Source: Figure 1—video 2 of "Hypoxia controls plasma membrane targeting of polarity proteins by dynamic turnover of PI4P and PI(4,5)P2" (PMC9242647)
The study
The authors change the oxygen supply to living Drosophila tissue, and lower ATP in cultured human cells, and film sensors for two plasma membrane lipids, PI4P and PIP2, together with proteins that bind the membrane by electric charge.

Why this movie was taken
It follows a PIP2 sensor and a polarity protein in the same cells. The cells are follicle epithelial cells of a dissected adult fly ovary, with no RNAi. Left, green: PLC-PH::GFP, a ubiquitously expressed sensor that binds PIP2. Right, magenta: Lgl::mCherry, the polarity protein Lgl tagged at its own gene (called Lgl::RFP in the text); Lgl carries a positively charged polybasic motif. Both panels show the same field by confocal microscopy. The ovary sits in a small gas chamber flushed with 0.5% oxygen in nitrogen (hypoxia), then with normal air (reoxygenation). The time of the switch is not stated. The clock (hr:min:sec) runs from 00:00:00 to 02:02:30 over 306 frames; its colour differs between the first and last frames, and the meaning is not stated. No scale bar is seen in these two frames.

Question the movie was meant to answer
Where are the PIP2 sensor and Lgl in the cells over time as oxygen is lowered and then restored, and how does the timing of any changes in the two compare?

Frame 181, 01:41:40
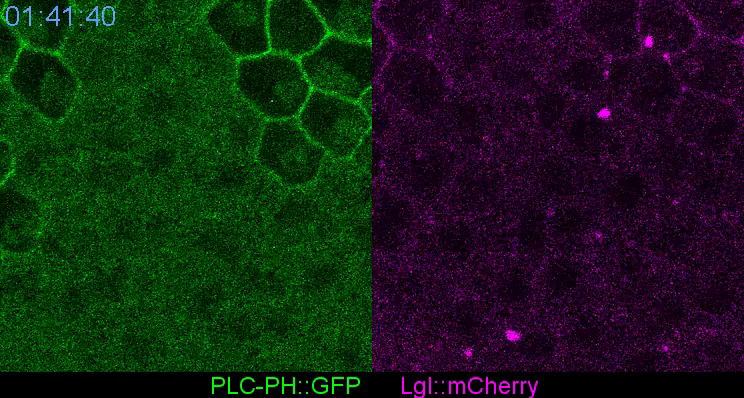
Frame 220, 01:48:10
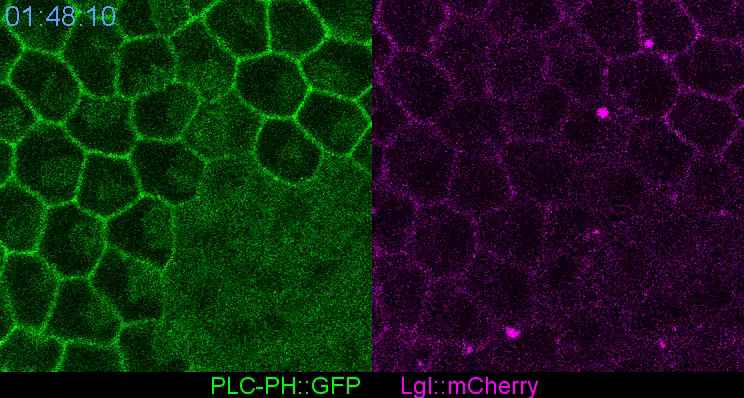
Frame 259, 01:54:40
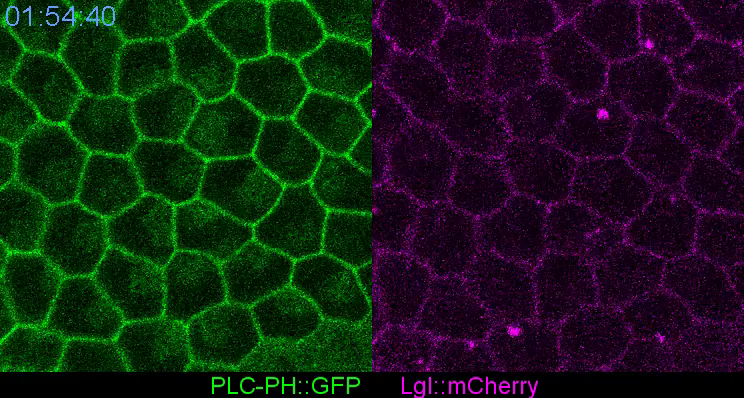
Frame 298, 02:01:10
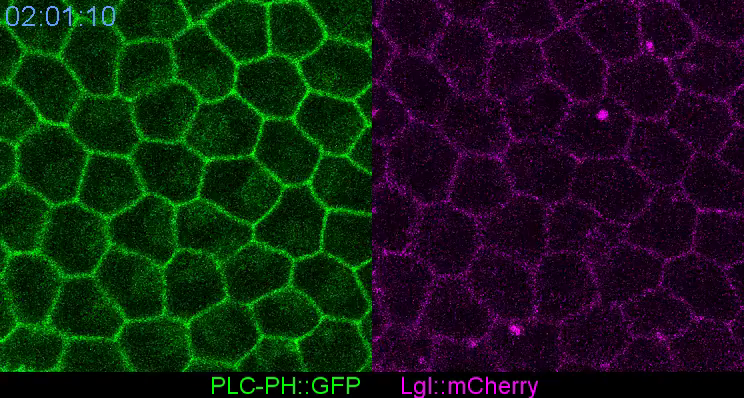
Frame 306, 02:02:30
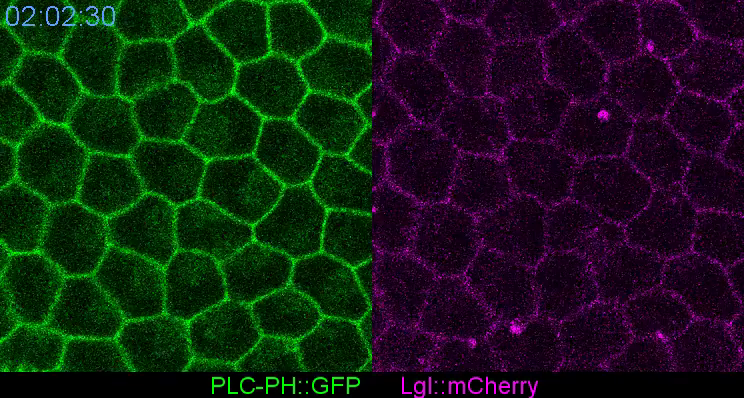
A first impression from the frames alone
Recovery has two origins, a moving front, a stall and holdouts. Frames: outlines first appear in two separated places. One early cluster barely expands for several minutes, a front then crosses from the other side at about one cell row per minute and stalls, and the remaining patch fills mainly from the cluster. Edge holdouts wait until about 119 to 120 min beside recovered cells. Inference: one smooth oxygen gradient does not readily give this pattern. Oxygen use by recovered cells, differing ATP reserves, or a spreading metabolic signal could contribute.

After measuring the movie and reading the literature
Cells regain membrane lipid in patches after hypoxia
In one fly egg-chamber movie, neighbouring cells regained the lipid PIP2 at their membranes at different times after air returned, beginning at two separate places, then sweeping, pausing and leaving a late edge cell; the cause was not tested, but uneven oxygen return is the likeliest.

The decisive tests, imaging oxygen or ATP in this field or repeating hypoxia in the same tissue, cannot be run on these files, so the cause is untested. What can be seen is the order in which cells recover.

When air returns, the follicle cells do not regain PIP2 together. I timed 38 cells in one egg chamber. The first lie at two separate places, upper right (98.5 min) and left (98.8 min), and 34 of 38 have a neighbour that recovered earlier. No cell switches between 101.7 and 104.3 min. A sweep then runs from the left at about three quarters of a cell row per minute, halts, and a last patch fills at 110 to 112.5 min, from the cluster and also from the right border. One timed edge cell waits until 119.5 min. Lgl follows the same order, lagging PIP2 in 28 of 38 cells, but shows no clear pause.

One measurement narrows the claim. By each cell's own cytosol, 11 of 89 touching pairs differ by more than 7.5 min; by membrane contrast, which mixes neighbours, none do. The order is spatial by either readout. Drift also overlaps the first recoveries, though the field is nearly still during the sweep.

All four other follicle movies opened show patches or a front, starting on different sides, and two show separate early sites, judged by eye. The pause appeared in none of the three measured, so it is a single case.

The first reader said one smooth gradient would not readily give this. As a plane it explains about half the variance, as a curved surface 68 to 78%. The order of PIP2 loss does not predict recovery (31 cells, rho 0.00). This speaks against a single fixed map of oxygen or reserve serving both phases, including a simple form of my own explanation. Uneven, changing oxygen return to an explant in oil remains likeliest. Differences between cells and spreading signals are not excluded.

The paper prints patchy frames and a two-step mean (Fig 1), and Fig 3 supplement 1 has a partly recovered field. I found no description of the pattern in the text read. The nearest paper opened shows an energetic wave in heart-cell monolayers under a coverslip. What is left as new is the per-cell timing here. The practical point is that field-averaged curves mix cells that each switch within about 1.2 min at different times.

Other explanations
1. Cell-to-cell ATP reserve or sensitivity: about 20% as main cause. For: 11 of 89 touching pairs differ by more than 7.5 min (cytosol). Against: strong spatial order; loss order does not predict recovery order (31 cells, rho 0.00); sensor level and cell area do not predict recovery (38 cells, rho 0.02 and 0.05). ATP was not imaged here.
2. Metabolic signal spreading between cells: about 10%. For: 34 of 38 cells have an earlier neighbour. Against: a border held for minutes beside recovered cells. The same contact count is expected from an oxygen front, so it does not discriminate.
3. Drift, focus tilt, bleaching or readout bias: about 10% for details, under 5% for the spatial order. Membrane contrast shortens the apparent hold (0 of 89 pairs above 7.5 min), and drift overlaps the first recoveries.
4. One smooth static oxygen gradient: poor as a plane; a curved or changing field is not excluded and is part of the preferred explanation.

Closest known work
Nearest opened: PMC9852550. In heart-cell monolayers under a coverslip, mitochondrial depolarization starts in the centre of the ischemic region and spreads to the coverslip edge, and instability after reperfusion is asynchronous between neighbours. Same: an energetic wave shaped by geometry, and uneven recovery. Differs: the wave is in the loss phase, in heart cells, read in mitochondria. Left as new: per-cell timing of PIP2 and Lgl recovery with separate origins and a pause in a fly epithelium (one egg chamber).
PMC9242647 (source, opened): same data; patchy frames and a two-step mean, spatial pattern not analysed.
PMC7986184 (passages): muscle energy recovery varies along the muscle with oxygen supply. Organ scale, no cells.
PMC11056769 (search summary only): local oxygen use in tissue slices; a method.
The group's 2015 Lgl hypoxia paper was not found by search and not read.

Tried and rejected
The first loss map on the recovery segmentation failed through drift and deformation in hypoxia. It was redone on early frames with loose matching (29 cells, rho -0.15) and again with an affine match (31 cells, median error 2.4 px): still no relation to recovery order. Sensor level and cell area failed as predictors. Pixel timing maps were ragged for Lgl and large cells, so only area curves were kept. The claim that a held border exceeds 7.5 min failed with membrane contrast (0 of 89 pairs). A repeat of the pause was sought in 3 movies and not found. Two scripts failed.

